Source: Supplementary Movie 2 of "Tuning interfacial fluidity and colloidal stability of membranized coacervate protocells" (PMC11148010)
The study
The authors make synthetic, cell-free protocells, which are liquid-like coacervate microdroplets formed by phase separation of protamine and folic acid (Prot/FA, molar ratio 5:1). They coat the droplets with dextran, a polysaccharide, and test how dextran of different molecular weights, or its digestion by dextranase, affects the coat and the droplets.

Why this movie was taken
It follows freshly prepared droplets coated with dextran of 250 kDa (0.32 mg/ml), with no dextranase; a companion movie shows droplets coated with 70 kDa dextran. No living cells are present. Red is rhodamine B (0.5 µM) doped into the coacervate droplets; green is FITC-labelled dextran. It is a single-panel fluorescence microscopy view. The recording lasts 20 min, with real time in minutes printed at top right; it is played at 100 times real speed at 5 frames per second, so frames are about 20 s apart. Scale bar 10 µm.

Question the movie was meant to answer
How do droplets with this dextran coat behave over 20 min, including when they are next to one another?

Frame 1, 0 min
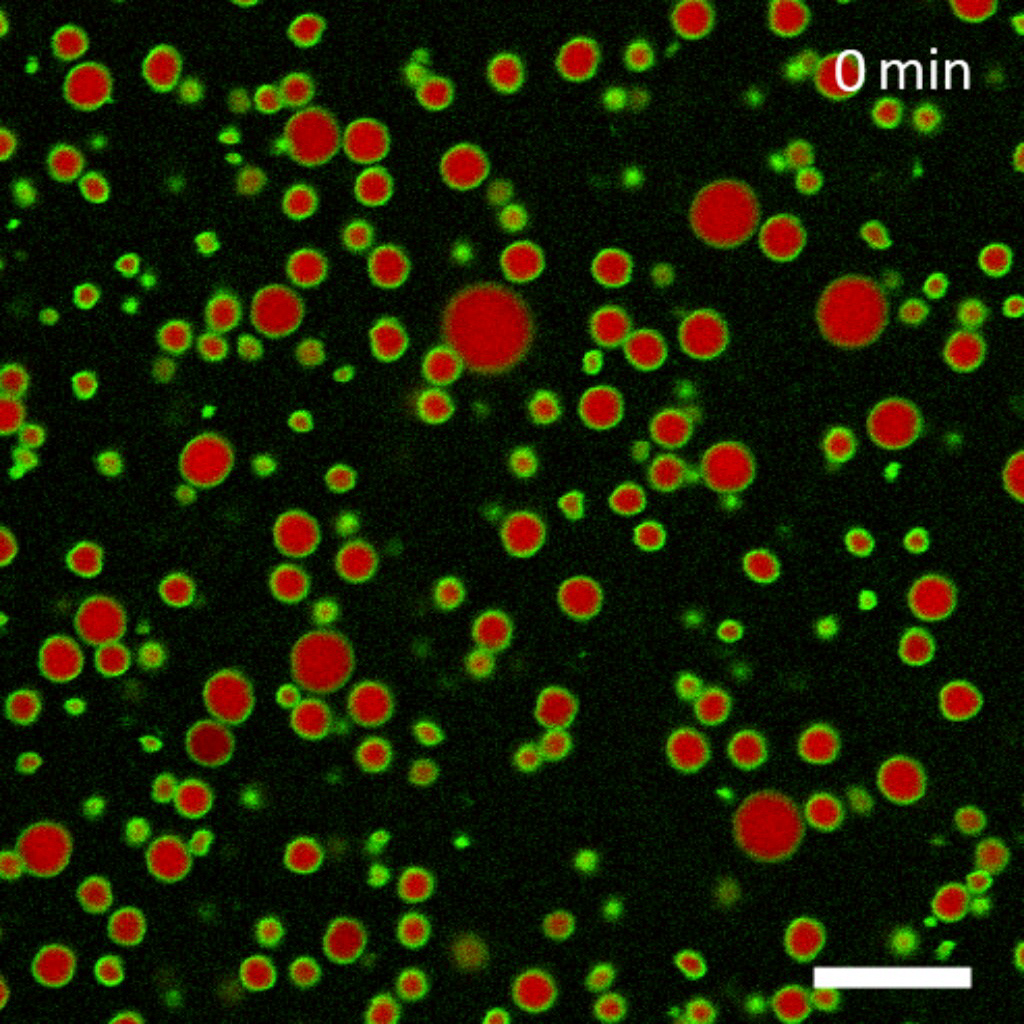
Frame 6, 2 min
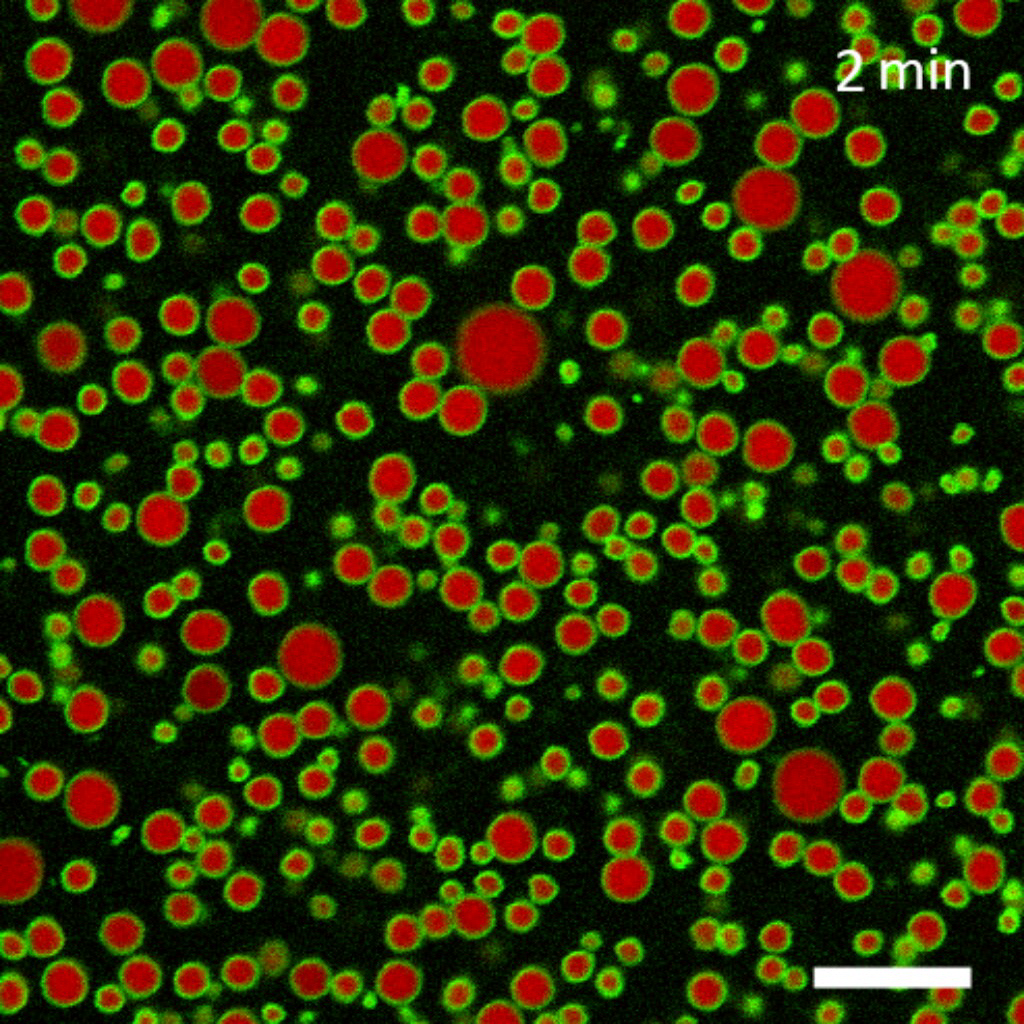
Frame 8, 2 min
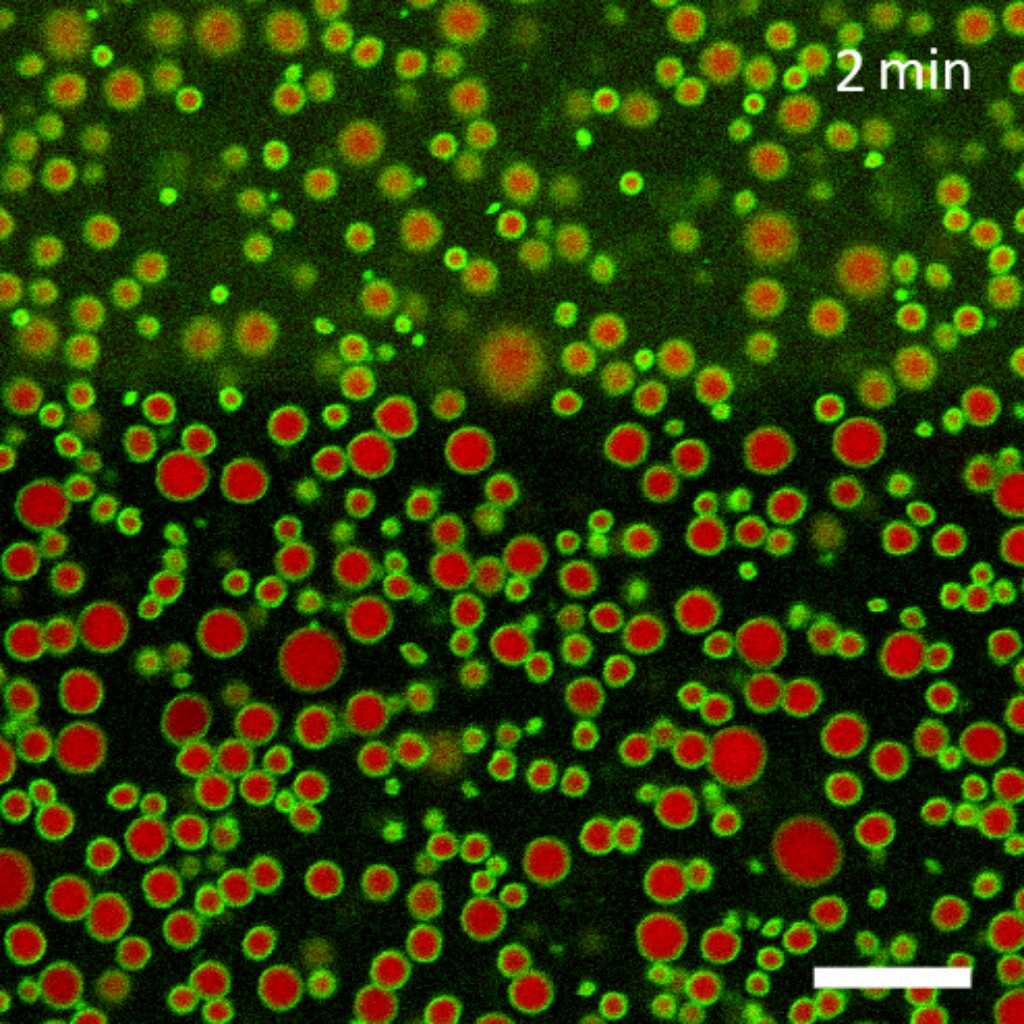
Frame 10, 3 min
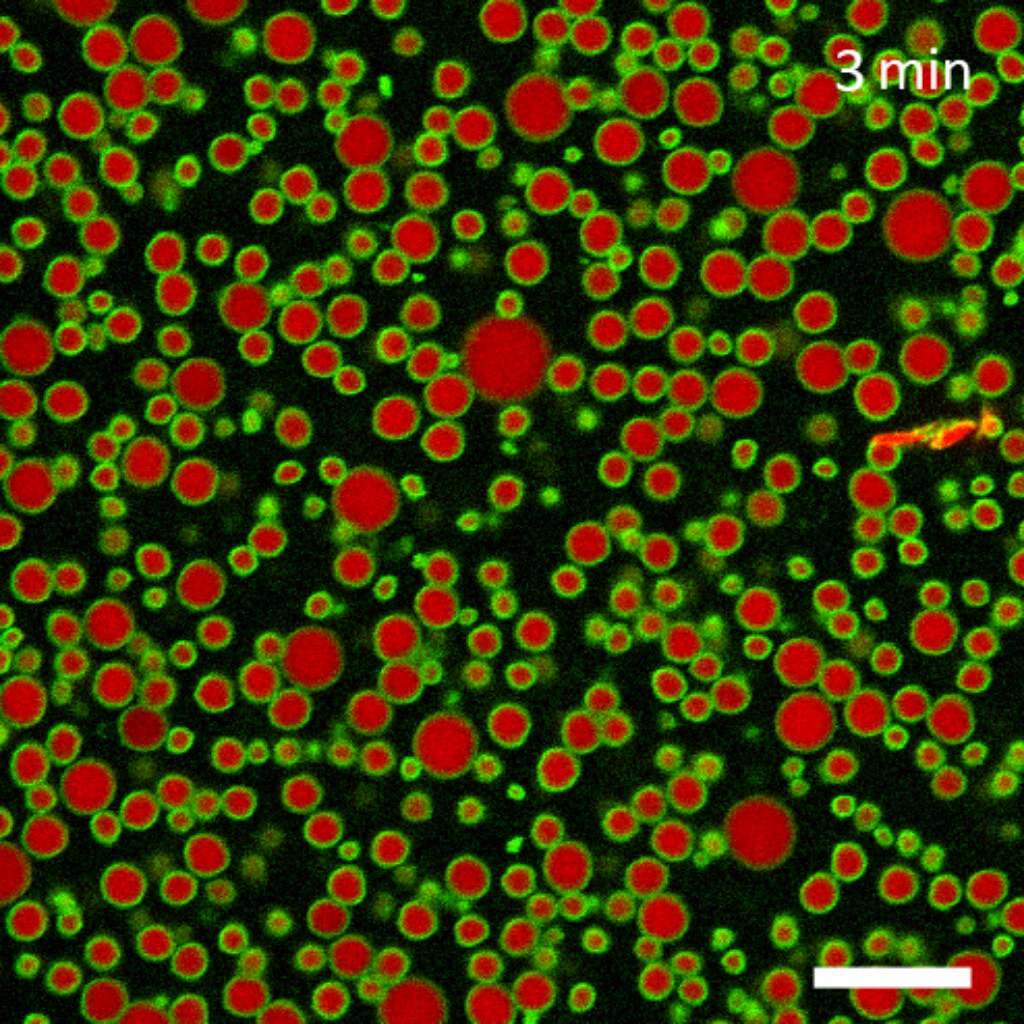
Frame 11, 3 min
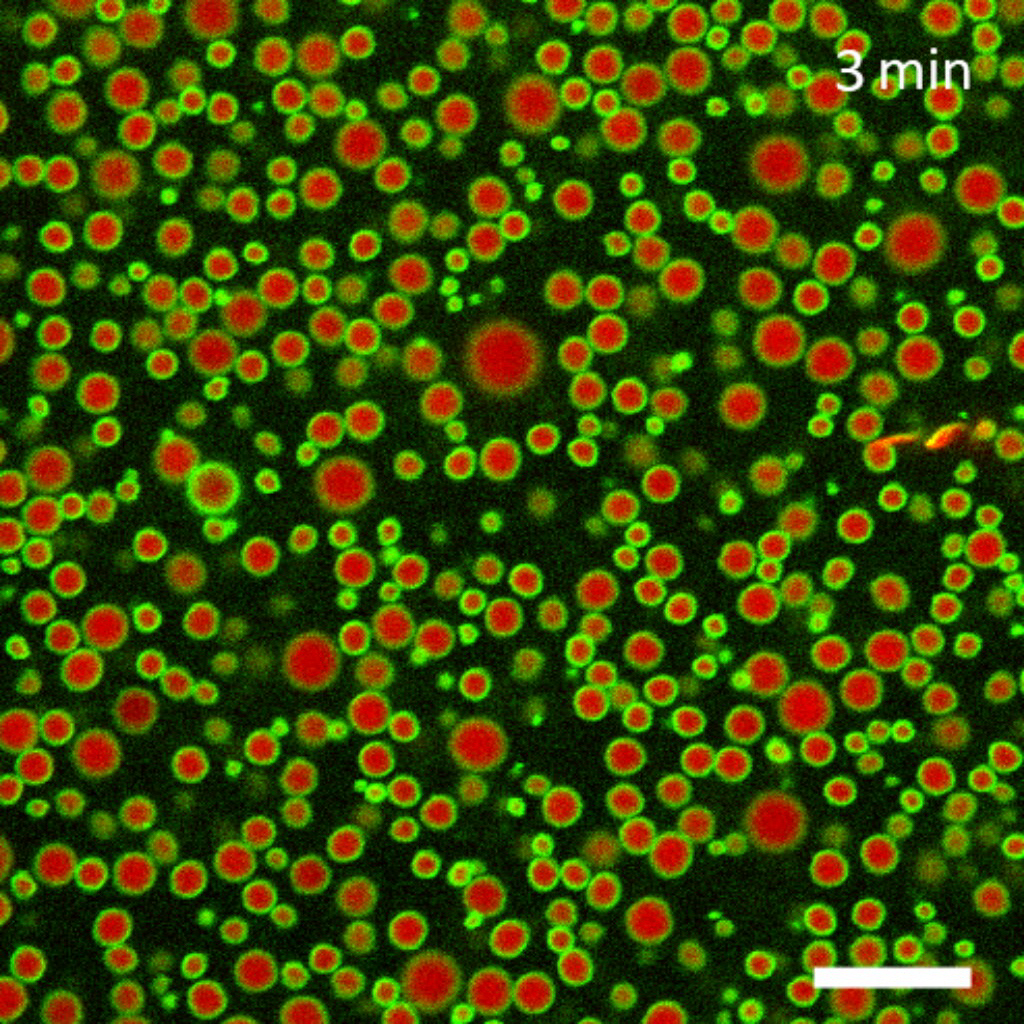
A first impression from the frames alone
Coat brightness falls with droplet size, possibly as 1/radius, as expected if dextran supply by diffusion limits coating. Seen: FITC-dextran rims are strong on small droplets and faint on the largest ones. The notes put 5 µm rims at less than half the brightness of 2 µm rims, still faint when a large droplet is cut at its widest. Established: diffusive supply to a sphere delivers material per unit area in proportion to 1/R, so a 5 µm droplet would receive about 40% of the coverage of a 2 µm one if adsorption is irreversible and the supply runs out. Fusion of coated droplets predicts the opposite, because area falls while bound dextran is kept. Inference: the pattern weakens the notes' idea that the faint rims come from fusion after coating. It favours transport-limited coating, or large droplets that grew before dextran arrived. The sparsely coated large droplets also show no visible fusion, so the coverage needed to prevent it may be well below that of small droplets.

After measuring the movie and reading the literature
Bigger coated droplets show proportionally fainter dextran coats
In these synthetic droplets the fluorescent sugar coat looks dimmer roughly in inverse proportion to droplet radius, but droplets in a companion movie follow nearly the same rule while they are merging, so the rule does not show that the coat was limited by how fast sugar reached each droplet.

The cause of this pattern could not be settled from the movies: z-stacks, a uniform-shell optical control and varied dextran dose are all missing.

The droplets are protamine/folate coacervates that take up a fluorescent dextran coat from solution. The first reader saw fainter coats on large droplets and proposed that dextran arrived by diffusion and ran out, leaving coverage falling as 1/radius.

The pattern is seen. In frame 1 the width-integrated coat falls from 72 at R about 1.16 µm to 40 at about 2.5 µm, though only 6 droplets exceed 1.7 µm. Over 61 droplets the slope is -0.96 +/- 0.05 with 7% scatter; pooled frames 1-18 give -0.94, CI -1.03 to -0.85. Single frames vary from -0.67 to -1.26 with focus. In simulated uniform shells, cut height removes at most about 13% of the integrated rim over this range, against 45% measured.

The cause is untested. The 70 kDa companion movie offers one check, because its droplets fuse after coating. If all dextran were kept, fused droplets should brighten and the population should leave the 1/R line. Instead the slope stays at -0.80 to -0.94 in 6 of 6 frames from 8 to 25. Corrected against unfused bystanders, 13 of 14 mergers were dimmer than conserved dextran predicts (median 0.70) and 13 of 14 dimmer than their parents (median 0.82); one went the other way. These mergers were picked automatically, not checked by eye, and their products were slightly larger than expected. With that caution, the first reader's rule that fusion must brighten the coat fails in this 70 kDa sample; it was not tested for 250 kDa, where the coat is much less mobile.

A cause tied to present size would cover both movies. Refraction through the droplet can give such slopes for some assumed indices, but none for others, and not as a clean power law. Shedding or readjustment of dextran is another. Against any strict size rule, some large droplets in the paper's figures have bright rims, and Movie 3, with the same 250 kDa dextran, shows a weaker trend. Supply-limited coating stays possible, at about 27%.

The paper calls the coating uniform and relates thickness only to dextran size; the dim rims are visible but unremarked. Supplementary Figs 1 and 5 were not opened for lack of calls. Seven searches found no matching report. The practical point is modest: in single confocal sections of these droplets, rim brightness should not be read as coat density without a size control.

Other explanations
1. Diffusion-limited irreversible coating with exhausted supply (250k only): about 27%. For: frame 1 slope -0.96, 7% scatter, not reproduced by cut geometry; negligible recovery of 250k after bleaching. Against: same law in fusing 70k droplets, where delivery history should not give it; weak slope in Movie 3 with the same dextran; Supplementary Fig. 2a (40k) shows fainter, fuzzier large rims amid bright free dextran, though cut height could do that. Supply exhaustion itself was not measured.
2. Cut height and blur alone: about 7%; explains lower and wider peaks but not the integral.
3. Fusion after coating with all dextran kept: under 3%, since it predicts brighter rims. Fusion with loss or apparent dimming is not excluded (13 of 14 mergers).
4. Fixed dose per droplet then growth (slope -2): under 3% (rms 0.20 vs 0.07).
5. Rhodamine quenching, gamma or clipping: about 5%. Core red is similar (150-170) above R 0.8 µm in frame 1, but no linearity test was possible.

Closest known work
Opened: PMC11148010, the nearest: same droplets, coating called uniform, no size analysis. PMC9910039 (passages): review of membranized coacervates; membranes described as well-delineated, no coat-brightness-versus-size law in the passages seen. What is left as new is only the measured roughly 1/R rim brightness and its persistence through fusion.
Seen as search listings only, not opened: PMC10683496 and PMC7165431, finite surfactant supply making droplet surface tension depend on size, but with surfactant inside aerosol droplets and no coat imaging; PMC8316449, simulated condensates with surfactant clients, about size conservation; PMC4379090, index mismatch lowers confocal peak signal in general.
Seven searches of titles and abstracts found no matching report.

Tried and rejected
Peak brightness alone, because off-equator cuts lower it. Droplets under R 1 µm in fits, because caps merge with the rim. First measurement run failed, fixed in a check. Late Movie 2 frames: too few isolated droplets. Movie 3 fits: miss the largest droplets, and its scale bar gives smaller droplets than Movie 2. Four of 18 merger candidates were dropped for very unequal parents. Bystander correction was added because focus changes raised rims by up to 16%. Visual checking of mergers and the remaining supplement pages were not done; no calls were left.

